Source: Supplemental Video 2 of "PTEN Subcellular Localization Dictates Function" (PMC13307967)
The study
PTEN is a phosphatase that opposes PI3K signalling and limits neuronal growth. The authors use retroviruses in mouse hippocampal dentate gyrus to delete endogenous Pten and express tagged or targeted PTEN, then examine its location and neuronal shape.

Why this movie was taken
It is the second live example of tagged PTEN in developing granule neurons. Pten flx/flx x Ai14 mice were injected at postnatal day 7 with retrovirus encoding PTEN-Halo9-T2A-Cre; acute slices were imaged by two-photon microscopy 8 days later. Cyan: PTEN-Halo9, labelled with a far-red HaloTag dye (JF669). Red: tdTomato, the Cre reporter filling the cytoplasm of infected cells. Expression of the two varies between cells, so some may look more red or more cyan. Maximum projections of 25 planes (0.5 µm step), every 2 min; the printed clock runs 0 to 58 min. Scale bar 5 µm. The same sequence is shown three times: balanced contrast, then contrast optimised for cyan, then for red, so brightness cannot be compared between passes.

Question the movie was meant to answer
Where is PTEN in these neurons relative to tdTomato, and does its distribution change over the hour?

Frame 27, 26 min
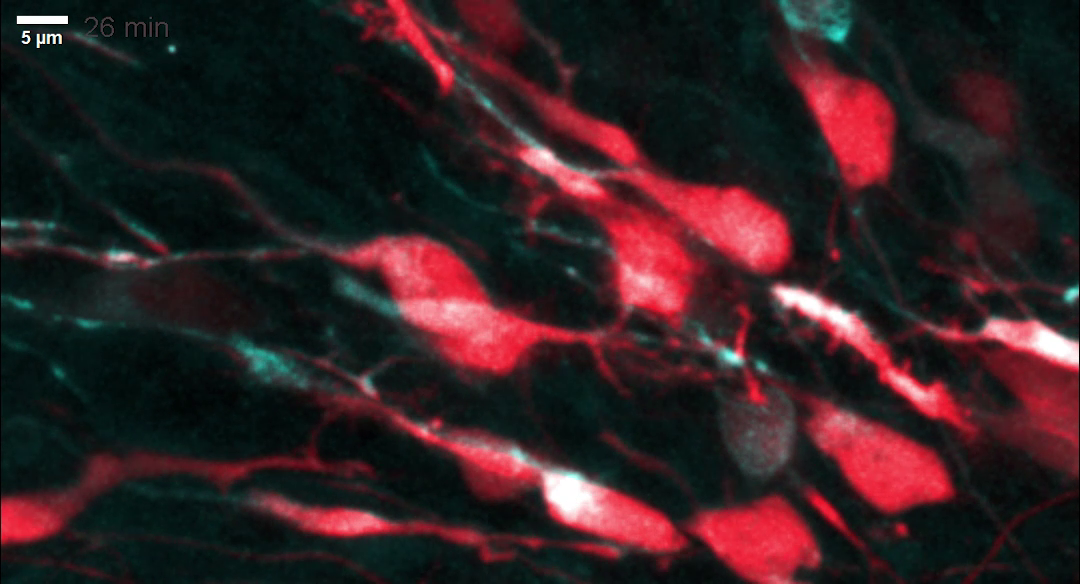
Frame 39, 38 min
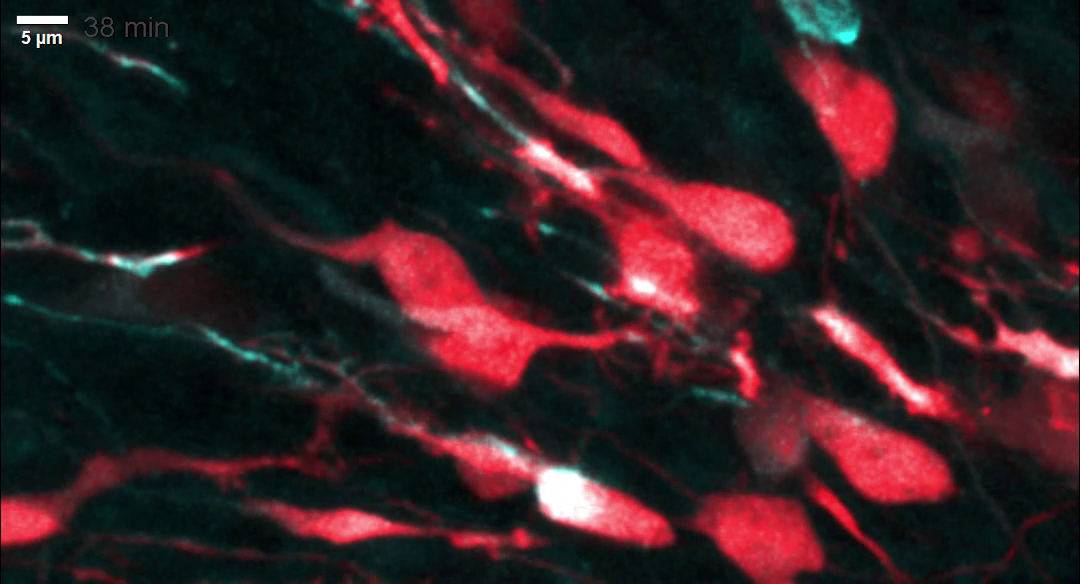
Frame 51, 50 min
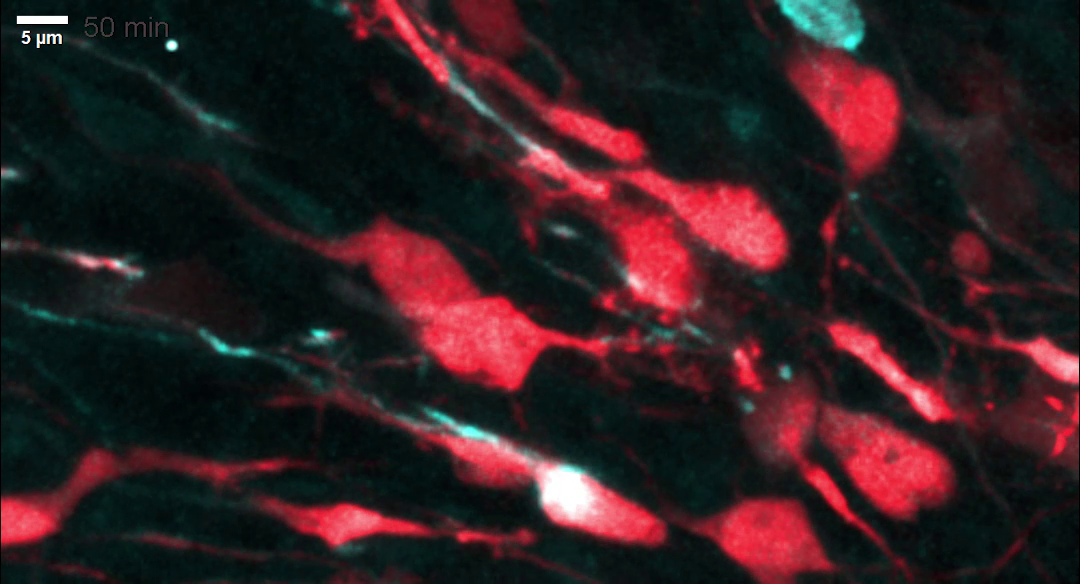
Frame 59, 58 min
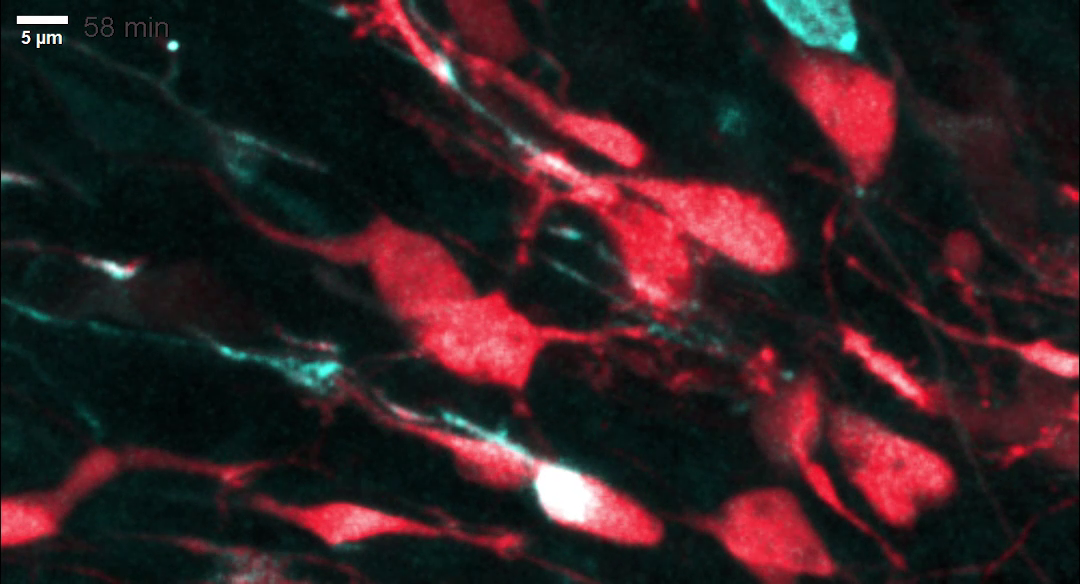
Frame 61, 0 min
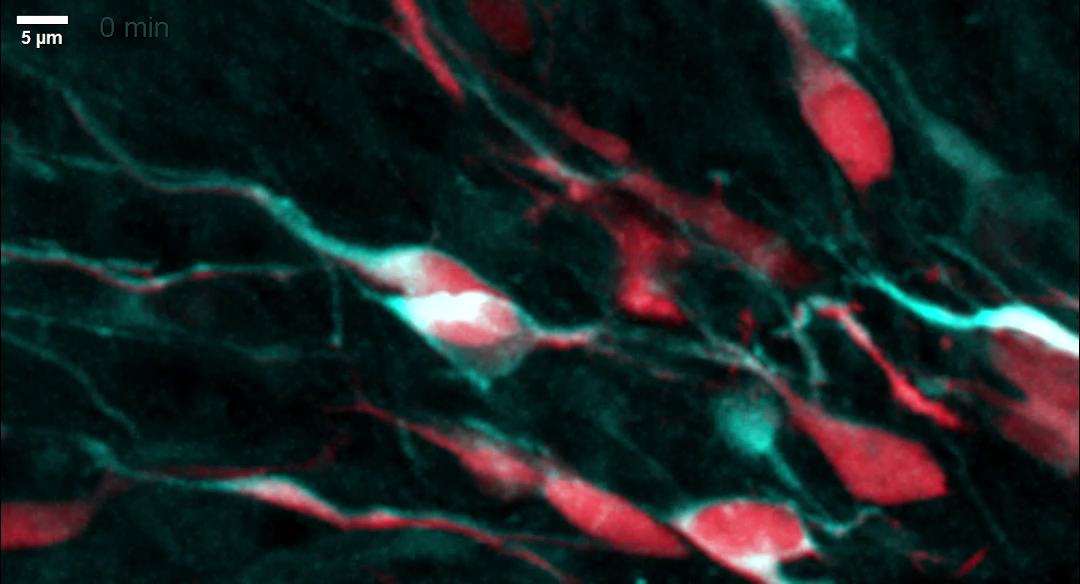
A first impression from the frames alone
A motile process loses most of its local PTEN while its tdTomato and its ruffling persist. Seen: PTEN fills the thick upper segment at about 24-34 min, shrinks to a small cap at the tip by 42-46 min and is nearly gone by 50 min. The tdTomato shaft stays bright and regrows knobs at 52-58 min. The PTEN-optimised pass (frames 91-119) shows the same sequence. Thinning should lower both markers. Known: PTEN removes PIP3, so local loss could permit PI3K signalling. Inference: PTEN moved down the shaft, was degraded, or belonged to a PTEN-rich neurite lying along the shaft. The PTEN streak beside the shaft at 10 min keeps the last option open.

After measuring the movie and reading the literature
PTEN-rich tip fades as a neuronal process shortens
In one process in one brain-slice movie, the PTEN-rich end faded over about 20 minutes while the red filler stayed bright per pixel, but the process also shortened and thinned, and a flattened movie cannot tell local PTEN loss from a PTEN-rich neurite leaving the imaged depth.

What cannot be tested comes first: no single optical planes, PIP3 reporter or inactive PTEN are available, so neither the cause nor any PI3K effect is shown. The case is one process in one movie, and it was not traced in media-1.

The observation is real. The upper segment is PTEN-rich at about 14-34 min, keeps a cap at 42 min and is at baseline by 50 min, in two contrast passes. In a fixed 4 um zone PTEN falls 67% while tdTomato falls 21%. Among 180 blocks of lasting tdTomato, the three largest falls in ratio are on this process.

Three measurements narrow it. The red process does not simply persist: its area falls from 56 to 25 um2 and its summed tdTomato by 59%. Two of those three blocks are at its lower end, so the loss is not confined to the upper segment, and most PTEN-rich places in the field decline somewhat. And PTEN first rises, as the tip fans out at 10-14 min; the tip retreats about 7 um before most of the fall.

Where the PTEN goes is unknown. Only about 13% of the loss appears in the next stretch of shaft and none beyond. Rapid degradation sits badly with the paper's 5.76-day lifetime.

Two explanations are nearly level. A single process with a changing tip is slightly favoured: the midlines of the two markers move together frame by frame (0.85, falling to 0.19 two frames later), and almost no bright PTEN lies outside the red outline after 12 min. Overlap of two cells is not excluded. Every PTEN-positive neuron is also red, the ratio steps sharply along the shaft, a PTEN streak lies on one edge at 10 min, large objects cross the stack edge, and only x and y drift were corrected. A focal offset between the channels, which I had suspected, is not supported.

The source paper already reports PTEN varying independently of tdTomato in growth cones, and rising there on collision (Fig. 1F-I). What remains is the fall after retraction, in one process. Published work links PTEN to growth-cone repulsion and PIP3 to growth-cone waves, but neither, in the passages read, follows PTEN itself. The original optical planes, which the authors offer on request, could show whether this is one cell or two.

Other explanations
1. Projection: a PTEN-rich neurite lies on or abuts a PTEN-poor shaft and withdraws or leaves the 12 um stack (about 40%). FOR: the five points against the best explanation; the final ratio equals a PTEN-poor soma; a PTEN band over the left soma pair fades 225 to 48 while red there falls only 224 to 134. AGAINST: midlines move together and almost no PTEN lies outside the red outline after 12 min. My check that the left band extends beyond its soma failed: the box held no signal, so that is by eye only. A channel focal offset from 1040 v 1240 nm is not supported: field-wide changes in the two channels correlate best at zero lag (0.66; 0.62 and 0.58 at +/-2 min).
2. PTEN moved down the shaft (about 5%). AGAINST: from 30 to 46 min the two upper zones lose 268k units, the next 4 um gains 34k (13%) and the rest loses 35k.
3. Local degradation (about 3%). AGAINST: 5.76-day PTEN lifetime in the paper, though local turnover is unmeasured.
4. Bleaching or display alone (about 2%). A mild field-wide decline exists (whole-field PTEN 35 to 32; most PTEN-rich blocks) but is far smaller, and the top cell brightens 77 to 180.
5. Thinning alone: rejected for the ratio; it explains part of the summed loss.

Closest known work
Nearest: PMC13307967 (source, opened): same movie; reports PTEN distribution independent of tdTomato and growth-cone PTEN rising on collision. Left as new: only the later fall after tip retraction, in one process.
PMC3774355 (opened in passages): PTEN needed for growth-cone repulsion by MAG and for the PIP3 drop in Xenopus; the passages read image PIP3, not PTEN.
PMC3737352 (opened in passages): PIP3-rich growth cones and travelling waves in hippocampal neurites at 6-8 um/min; PIP3 not PTEN, and much faster than the 0.4 um/min tip retreat here.
PMC6203803 (abstract only): mutual exclusion of PTEN and PIP3 in motile cells.
PMC8201722 (abstract only): PTEN moves to the rear membrane in Dictyostelium electrotaxis.
Six searches showed no live loss of tagged PTEN from a retracting neuronal process; a limited search.

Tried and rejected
Pass 3 red clips and was not used for ratios. Lateral drift is 2.9 px or less. Global bleaching alone, movement down the shaft and a strong channel focal offset were rejected. Step fits are unreliable early and after 40 min; only the better fits support the step. One baseline soma box drifted and was dropped. The 'left band outside soma' box was empty and tests nothing. Z drift cannot be measured in projections. After the midline test I moved the single-process reading slightly ahead of overlap.

